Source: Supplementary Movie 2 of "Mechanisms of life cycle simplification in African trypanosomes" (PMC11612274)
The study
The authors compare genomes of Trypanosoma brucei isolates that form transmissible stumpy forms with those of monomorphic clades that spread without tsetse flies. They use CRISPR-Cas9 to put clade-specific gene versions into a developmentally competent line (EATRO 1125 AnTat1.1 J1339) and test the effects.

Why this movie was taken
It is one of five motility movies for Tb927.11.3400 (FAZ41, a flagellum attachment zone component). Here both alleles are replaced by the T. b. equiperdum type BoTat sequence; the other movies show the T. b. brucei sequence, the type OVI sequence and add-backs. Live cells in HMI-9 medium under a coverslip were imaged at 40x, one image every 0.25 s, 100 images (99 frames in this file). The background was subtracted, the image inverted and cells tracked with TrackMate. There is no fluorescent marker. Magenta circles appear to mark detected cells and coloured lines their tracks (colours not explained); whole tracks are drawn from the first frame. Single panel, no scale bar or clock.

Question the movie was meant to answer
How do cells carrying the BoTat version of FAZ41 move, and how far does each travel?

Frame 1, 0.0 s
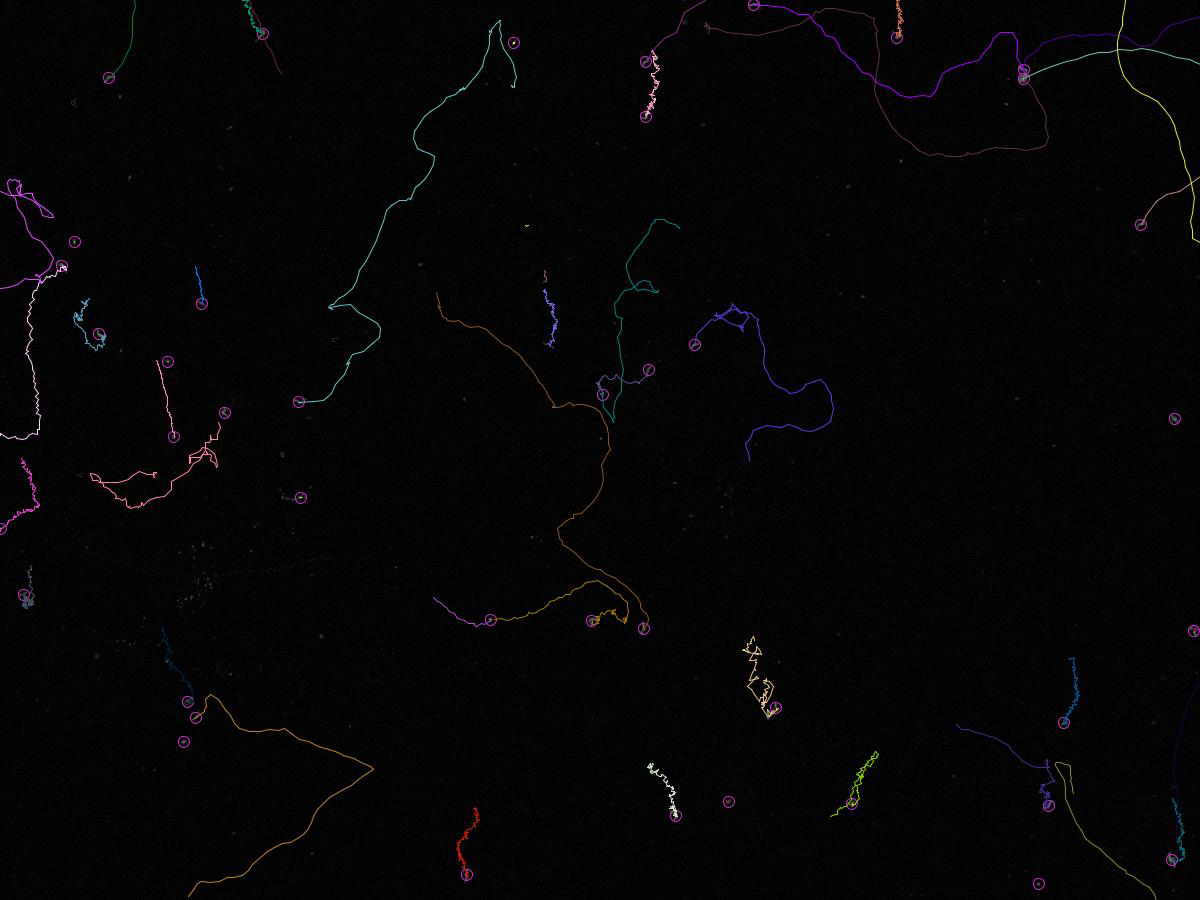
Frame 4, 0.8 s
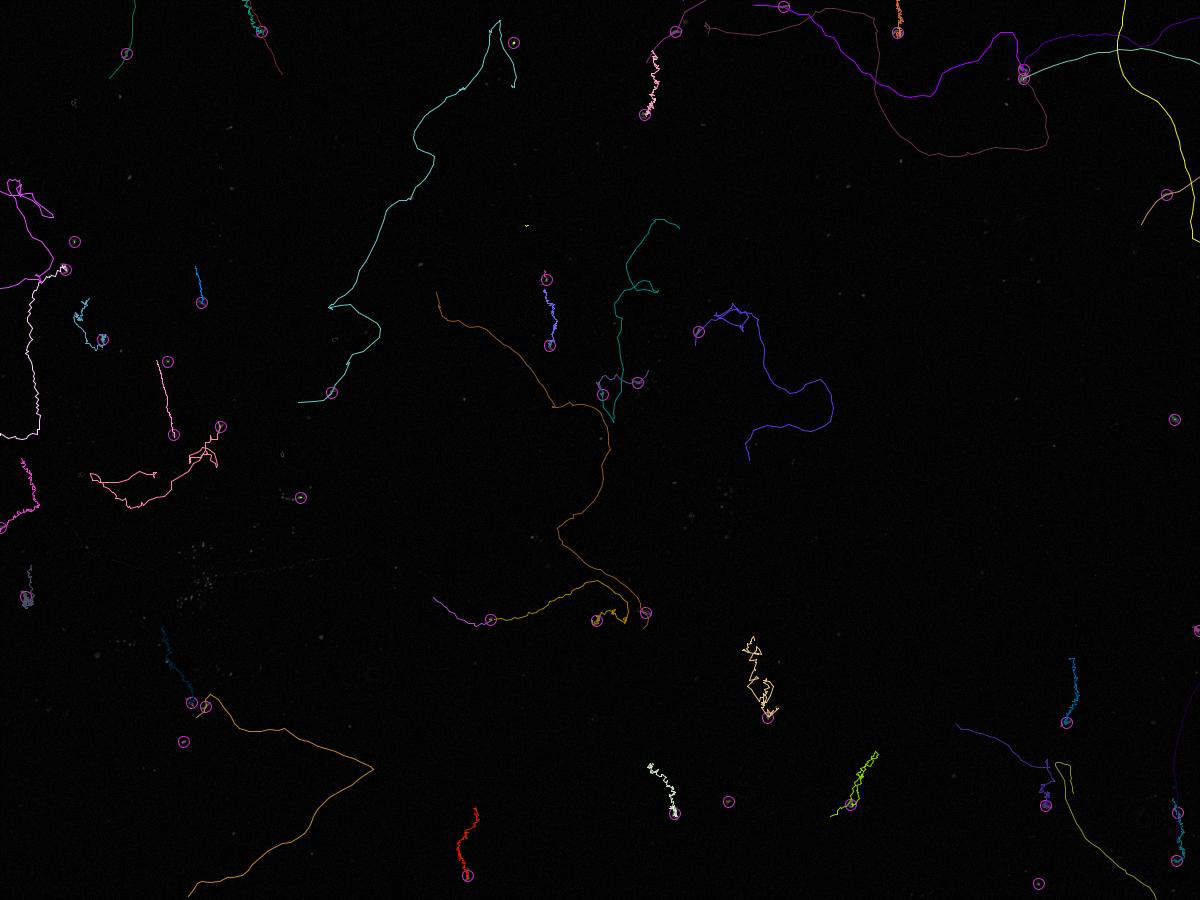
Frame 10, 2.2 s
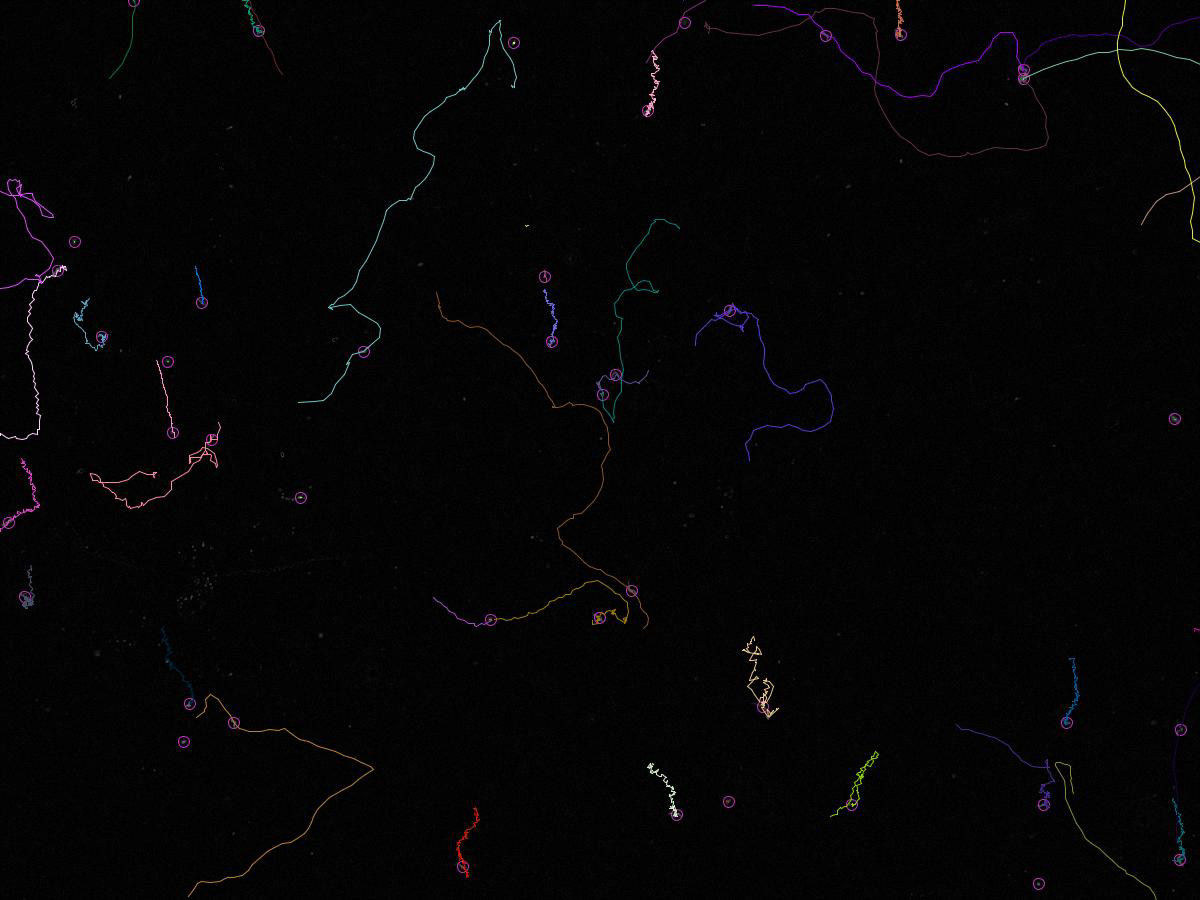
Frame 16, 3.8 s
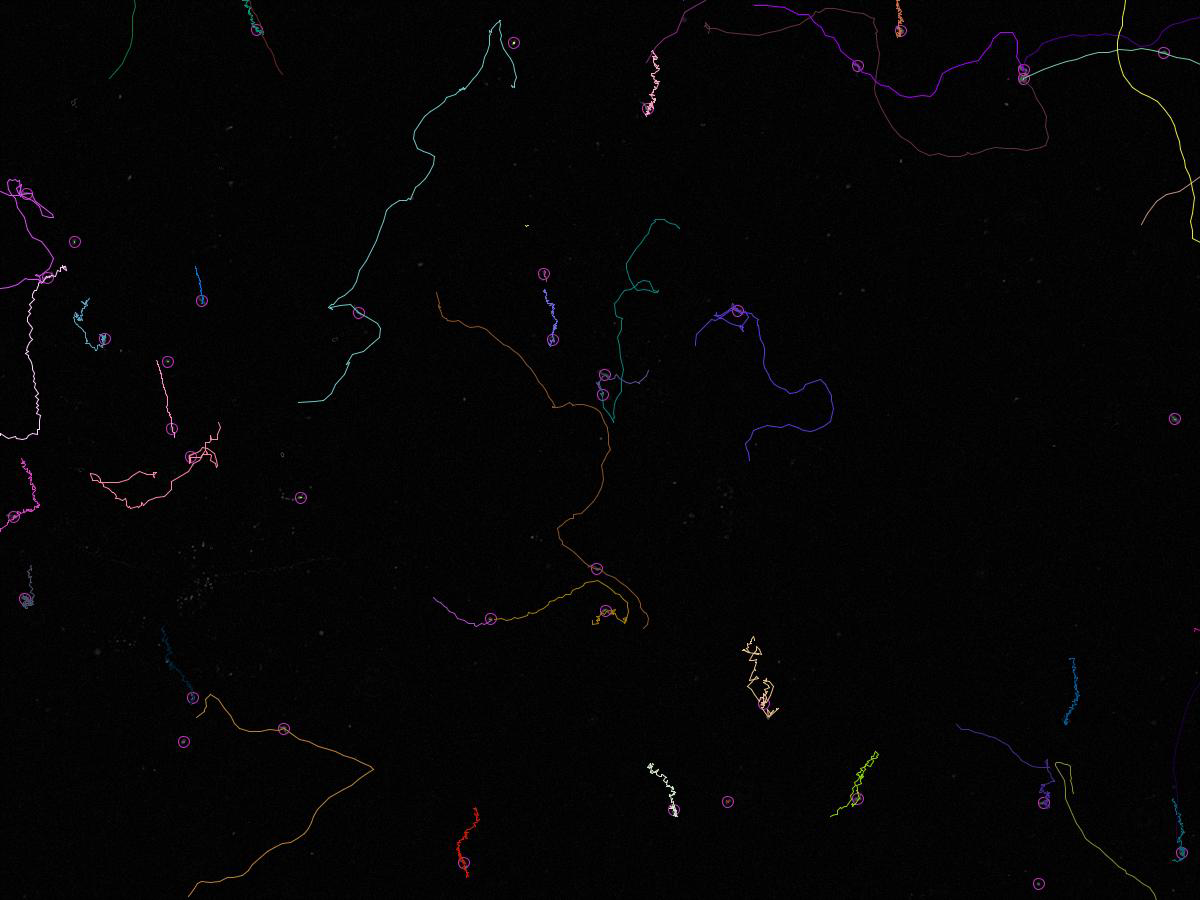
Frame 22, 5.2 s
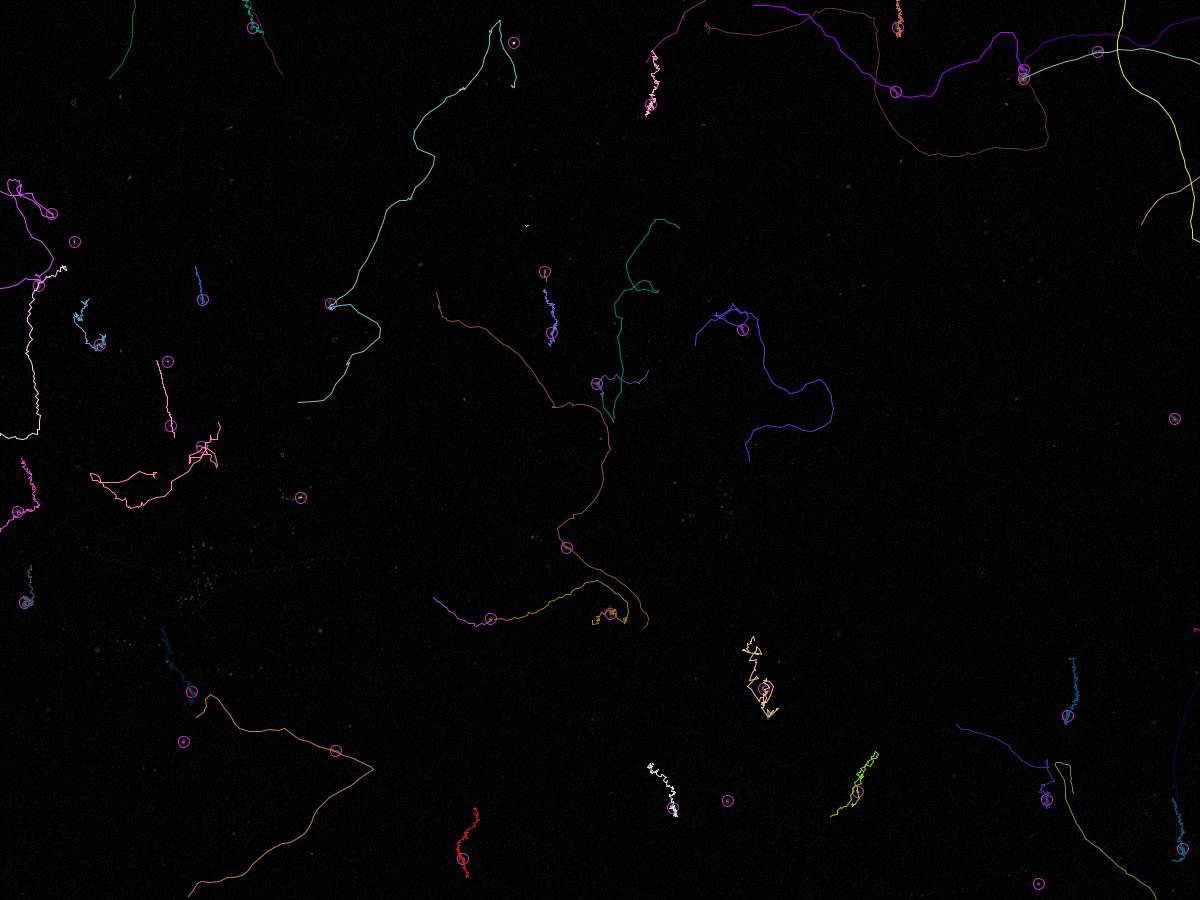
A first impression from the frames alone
A cell held in a tight knot for about 17 s, then released into the shared drift. This cell shuffles within about one circle width until about 17.5 s, while the neighbour on a straight short path drifts steadily past the same stretch of time. It then leaves the knot and moves in nearly the drift direction, at about the neighbour's pace, to the end of the movie. The knot-then-tail shape fits a cell tethered to the glass, perhaps by one end or the flagellum, that detaches abruptly while still wriggling. My notes grouped it with the drifting cells and missed this switch. Tethering is an inference: the cell could instead have been beating just enough to hold station and then lost thrust, or moved from still fluid near the glass into faster flow.

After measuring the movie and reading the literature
A wriggling trypanosome holds station, then moves off
One wriggling trypanosome stayed in almost the same place for about 16 seconds while its neighbours drifted past, then moved off slightly faster than the drift; whether it was briefly stuck to the glass or swimming weakly against the flow cannot be told from this movie.

What holds the cell is untested. The check that would settle it, seeing one fixed point on the body, cannot be run here, because the drawn track covers the cell during the hold and its image is only about 10 px long.

What is seen is clear, for one cell in one movie. From frame 1 to about frame 65 a wriggling trypanosome near the left edge stays within a small patch, and then it moves steadily up the image. A broken-line fit places the change at frame 65 (95% 60-69), about 16 s in, a little earlier than first reported. Six slow reference cells drift upward from the start, at about 0.5 rising to 0.8 px per frame, while specks on the glass stay put, so the fluid is moving and not the stage. During the hold the cell falls 48 px behind the drift; the references scatter by at most 6.5 px in that direction. It is one object throughout.

I lean slightly towards plain swimming (0.48). The wriggle is the same before and after (1.5-1.7 px). During the hold the cell creeps about 12 px upstream. After release it outruns the reference drift by 0.3-0.4 px per frame, while the one other usable cell at that edge does not. A weak thrust that roughly cancels the drift and then turns would do this, but its direction is inferred.

A brief tether stays likely enough to keep (0.38). This is the longest hold in its movie, 77 frames against 60 for the longest control. Still-then-move tracks outnumber the reverse by 13 to 8 among 364 long tracks, with loose labels. I tested whether wriggling cells rest against the glass more often than chance. In three other drifting movies they do not (32 windows against 29, 23 and 34), but the test would notice ten real resting windows only about one time in five in the larger movies, so it does not exclude rare sticking. A move out of still fluid near the glass is a third option (0.11): a barely wriggling neighbour also sped up, at frame 42.

Such tracks appear in three of the four other movies, including both add-back lines, and in none of 29 long tracks from the T. b. brucei line. With one movie per line, nothing can be said about the FAZ41 version.

The paper plots only pooled straight-line speed (Fig. 2f), and the passages read mention neither drift correction nor held cells. Stop-and-go swimming is already described in T. brucei, and anchoring to glass in T. carassii. A real event, but a familiar kind. Overlay-free images at higher magnification would decide it.

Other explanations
(1) Reversible contact or tether to the glass, then release. For: near-zero lab velocity for 65 frames with wriggling; a clear change point; longest hold in the movie; still-then-move outnumbers move-then-still 13 to 8 over 364 long tracks (loose labels); trypanosomes of another species anchor to glass. Against: no pivot seen (untestable), slow upstream creep, speed after release above the drift. The flattening of its MSD (38, 50, 60 px2 at lags 16, 32, 48) does not discriminate: three of six drift-corrected free cells reach a similar or lower 36, 42 and 64 px2 at lag 48. Probability 0.38.
(2) Depth change from still fluid near the glass to moving fluid. For: 1 barely wriggling neighbour at (202,303) goes from -0.14 to -0.54 px/frame at frame 42 (wriggle about 0.55 px), so something other than beating slows objects here. Against: no brightness step (weak measure); later speed exceeds that of the six references. Depth not measured. Probability 0.11.
(3) Tracker join or late onset of drift. Against: no gap over one frame; references drift from frame 1 (the drift does quicken from 0.53 to 0.84, which is shared and too small). Probability 0.03.

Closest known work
Nearest: PMC3116898 (Uppaluri 2011, opened): T. brucei 'intermediate walkers' swim, stop, tumble and go again. Same: stop-then-go paths within one track. Different: no FAZ41 alleles; no shared drift as reference. Left as new under the leading reading: nothing of substance. 
PMC3358310 (opened): bloodstream T. brucei switch between slow tumbling and fast swimming; 3D tracking. 
PMC6759355 (Doro 2019, opened): T. carassii anchors by its posterior end to glass, flasks and vessel walls with the flagellum free; nearest for the tether reading. Different species, and the anchor is seen there. Left as new if tether were true: a brief hold and release in bloodstream T. brucei on untreated glass. 
PMC4180810 (opened): T. brucei in an optical trap dragged out by flow; cites untrapped cells aligning flagellar tip upstream. The hold is artificial. 
PMC4752354 (opened): mentions flagellar adhesion of T. congolense to endothelium.

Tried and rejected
The first ring detector broke tracks; replaced by a median-subtracted detector and a local tracker for this cell. Looking for a pivot in the green channel failed because the overlay hides the body: no evidence either way. The resting-velocity test was first taken as evidence against tethering; a check on its power showed it is too weak, and I withdrew that weight and raised the tether probability from 0.33 to 0.38. In that power check I modelled the window counts as Poisson; windows from one track are not independent. The MSD plateau was rejected as a discriminator. Still/move labels are loose and include slow creepers and probable linker swaps in the crowded OVI add-back movie. One movie per line, so no allele comparison. No micrometre scale used, as the file has none.

